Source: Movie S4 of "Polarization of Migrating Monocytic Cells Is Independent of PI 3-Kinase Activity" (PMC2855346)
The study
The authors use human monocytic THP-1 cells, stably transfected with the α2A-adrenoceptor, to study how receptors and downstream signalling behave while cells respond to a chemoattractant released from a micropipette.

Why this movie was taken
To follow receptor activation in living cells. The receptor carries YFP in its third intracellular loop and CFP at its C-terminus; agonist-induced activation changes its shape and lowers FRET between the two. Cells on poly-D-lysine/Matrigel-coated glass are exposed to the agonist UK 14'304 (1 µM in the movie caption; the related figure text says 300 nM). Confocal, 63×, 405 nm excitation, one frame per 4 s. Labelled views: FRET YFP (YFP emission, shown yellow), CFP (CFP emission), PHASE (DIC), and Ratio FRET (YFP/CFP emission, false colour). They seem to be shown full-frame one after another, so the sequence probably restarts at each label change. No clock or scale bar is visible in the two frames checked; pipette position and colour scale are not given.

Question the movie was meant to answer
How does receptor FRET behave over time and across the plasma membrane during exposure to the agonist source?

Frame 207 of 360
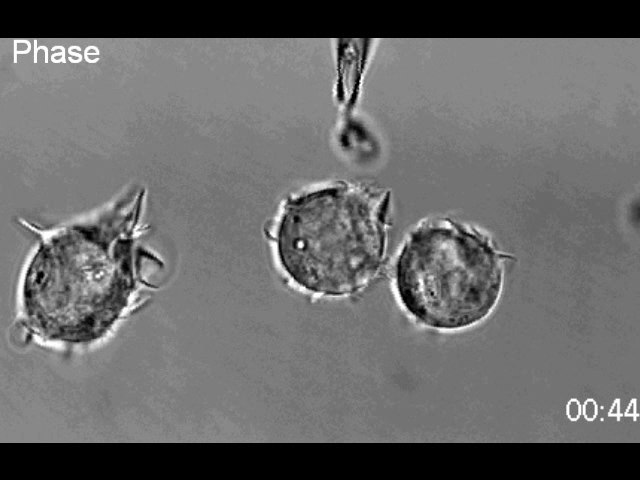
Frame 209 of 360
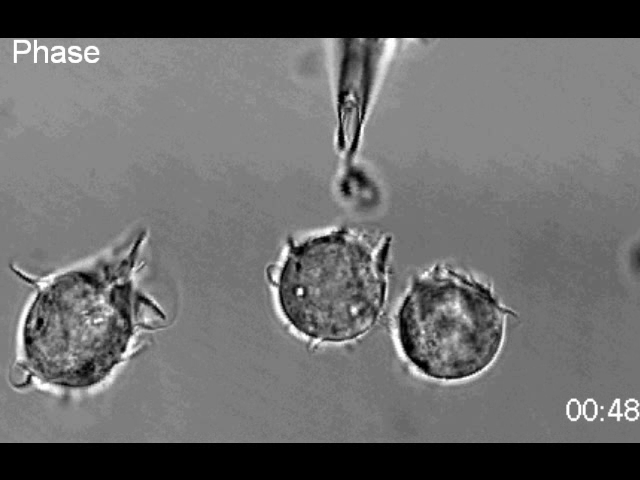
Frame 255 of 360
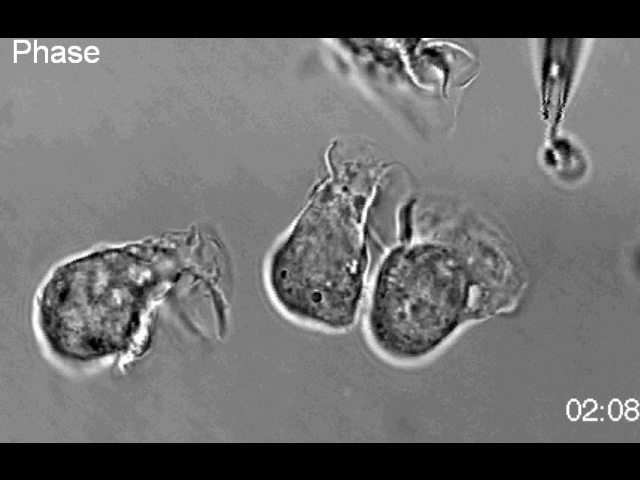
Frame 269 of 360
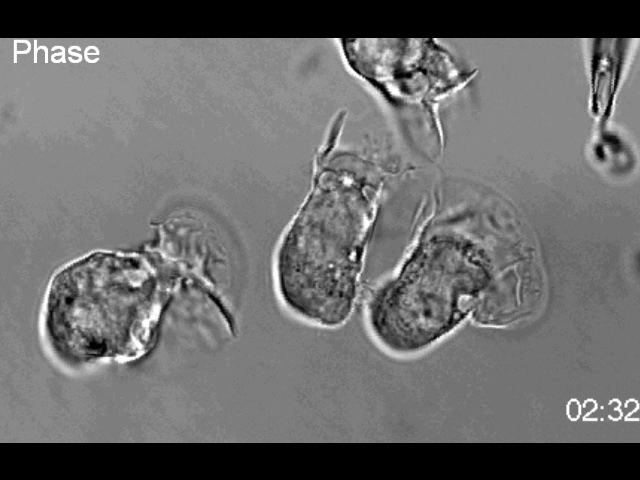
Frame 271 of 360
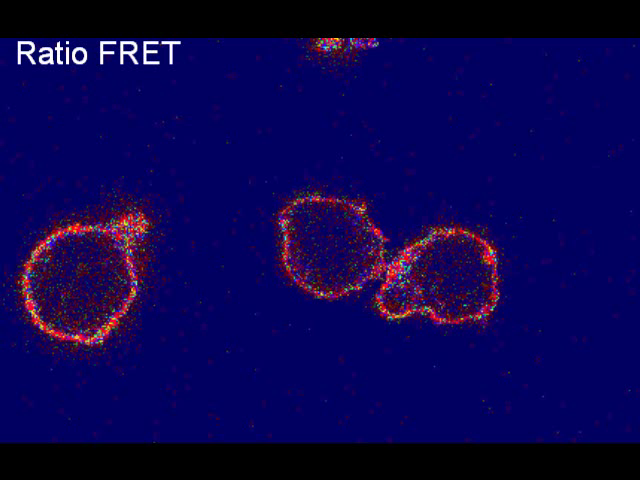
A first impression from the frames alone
Neighbouring cells answer a moved source differently: one keeps its old front, the other builds a second. Between about 00:56 and 01:20 the pipette moves from beside the middle cell to the far side of the right-hand cell. The middle cell goes on extending where the tip had been. The right-hand cell leaves its first ruffled side and spreads a broad far-side lamella toward the new tip position. This could reflect front memory in the middle cell and re-steering in the right-hand cell, or simply different local agonist. The right-hand cell already had a far-side spike by about 00:36–00:44, so the new front may have grown near a pre-existing site.

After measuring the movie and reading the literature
Neighbour cells react differently to moved attractant
When an attractant pipette was moved sideways past two touching monocyte-like cells, one (1 of 2) kept growing the front it already had while the other (1 of 2) added a second front on its far side and later merged both into one facing the pipette; one pair of cells cannot say why.

The deciding tests are missing: there is no tracer for the gradient, one pipette move and one pair of cells. What follows is a description of 2 cells; the cause is untested.

The pipette in Movie S4 moves sideways over two neighbouring THP-1 cells, mostly within about 12 s from 56 s. I tracked the tip in DIC and the outlines in YFP+CFP. The tip bearing swings by about 60 degrees for both cells.

The middle cell (1 of 2) kept its front: 54 degrees before the move, about 40 during it, then 56-67 until 152 s while the tip lay at 17-28 degrees, for three radius cut-offs. Against the first reader, that front was already 31 degrees off the old tip bearing, and a nub at that side is visible before the pipette arrives.

The right cell (1 of 2) added a front. Its ruffle stayed near 100 degrees while a far-side protrusion appeared at 76 s in DIC and 84-92 s in fluorescence. For about a minute both flanked the pipette direction; the gap filled, and by 140 s the mean front matched the tip (40 against 39 degrees). The first ruffle lasted to about 144 s, so 'leaves its first side' is too strong. The earlier spike drifted away and vanished by 76 s, so the new front is not that spike, although a favoured site near its first position is not excluded.

Why they differ cannot be decided. Tip distance doubled for the middle cell only. Under an assumed point source its cue fell from 3.0 to 1.6 fold, and from 88 s the right cell lay between it and the pipette. Geometry alone predicts a turn that did not happen; obstruction came about 20 s after the move; and persistence does not separate the cells, since both kept old fronts. Age, distance and contact vary together.

In other movies, re-steering to a displaced pipette is seen by eye in 3 of 5 opened, and neighbours differ in 1 of 5, with wortmannin. I did not measure those.

The paper reports new leading edges at any membrane site after displacement, and treats S4 only as a FRET record (Fig 7). Polarity-dependent reversal, competing fronts and directional memory are known in HL60 and Dictyostelium. What remains is one confounded pair: a new case of a known kind.

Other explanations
1) Front memory depending on front age: about 13%. For: the older front was kept alone, the younger supplemented. Against: both cells kept old fronts; n = 1 each; confounded.
2) Local agonist/geometry only: about 10%. For: distance doubles only for the middle cell. Against: its front direction is not the tip direction. Real gradient and backpressure jet not imaged.
3) Contact only (blocked by right cell, or drawn to the descending upper cell): about 10%. For: overlap from 88 s; lamella meets the upper cell at the end. Against: overlap begins about 20 s after the move.
4) Right-cell front grown from the earlier spike itself: under 5%; same favoured site not excluded.
5) Segmentation, focus or stage artefact: under 5%; seen in DIC and fluorescence, and the stage shift precedes the move. Out-of-focus start makes fluorescence date the new front about 8-16 s late.

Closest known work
PMC2855346 (source, opened) is nearest: same cells, new front after pipette displacement. Left over: one neighbour that did not re-steer, and a two-front stage in the other, in one pair.
PMC8595366 (opened): HL60 in channels; optogenetic receptor input reverses weakly but not strongly polarized cells. Same kind of difference between cells; differs in cell type, confinement and stimulus.
PMC10150694 (opened): HL60 with two competing, locally stable fronts, decided late. Same coexistence; there an obstacle splits the front.
PMC10553818 (opened): HL-60, PI3K optogenetics; cells favour cues nearer the existing front. It cites Gerisch & Keller 1981 (granulocytes and micropipettes; not opened).
PMC7877599 (opened): memory of about 20 s and about 2 min in Dictyostelium, applied to neutrophils; similar timescale, not monocytes.

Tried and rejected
Automatic watershed splitting failed from 100 s where the cells touch; replaced by hand-placed centres and split lines, overlays inspected. Rejected: that the new front is the old spike. Not supported: that the middle front faced the old tip (31 deg off), or that the right cell promptly left its first ruffle. Tip matches before 20 s are spurious (score below 0.5) and ignored. The left cell was not measured: by eye its front already lay toward both pipette positions. Front age as predictor is confounded and was not tested.

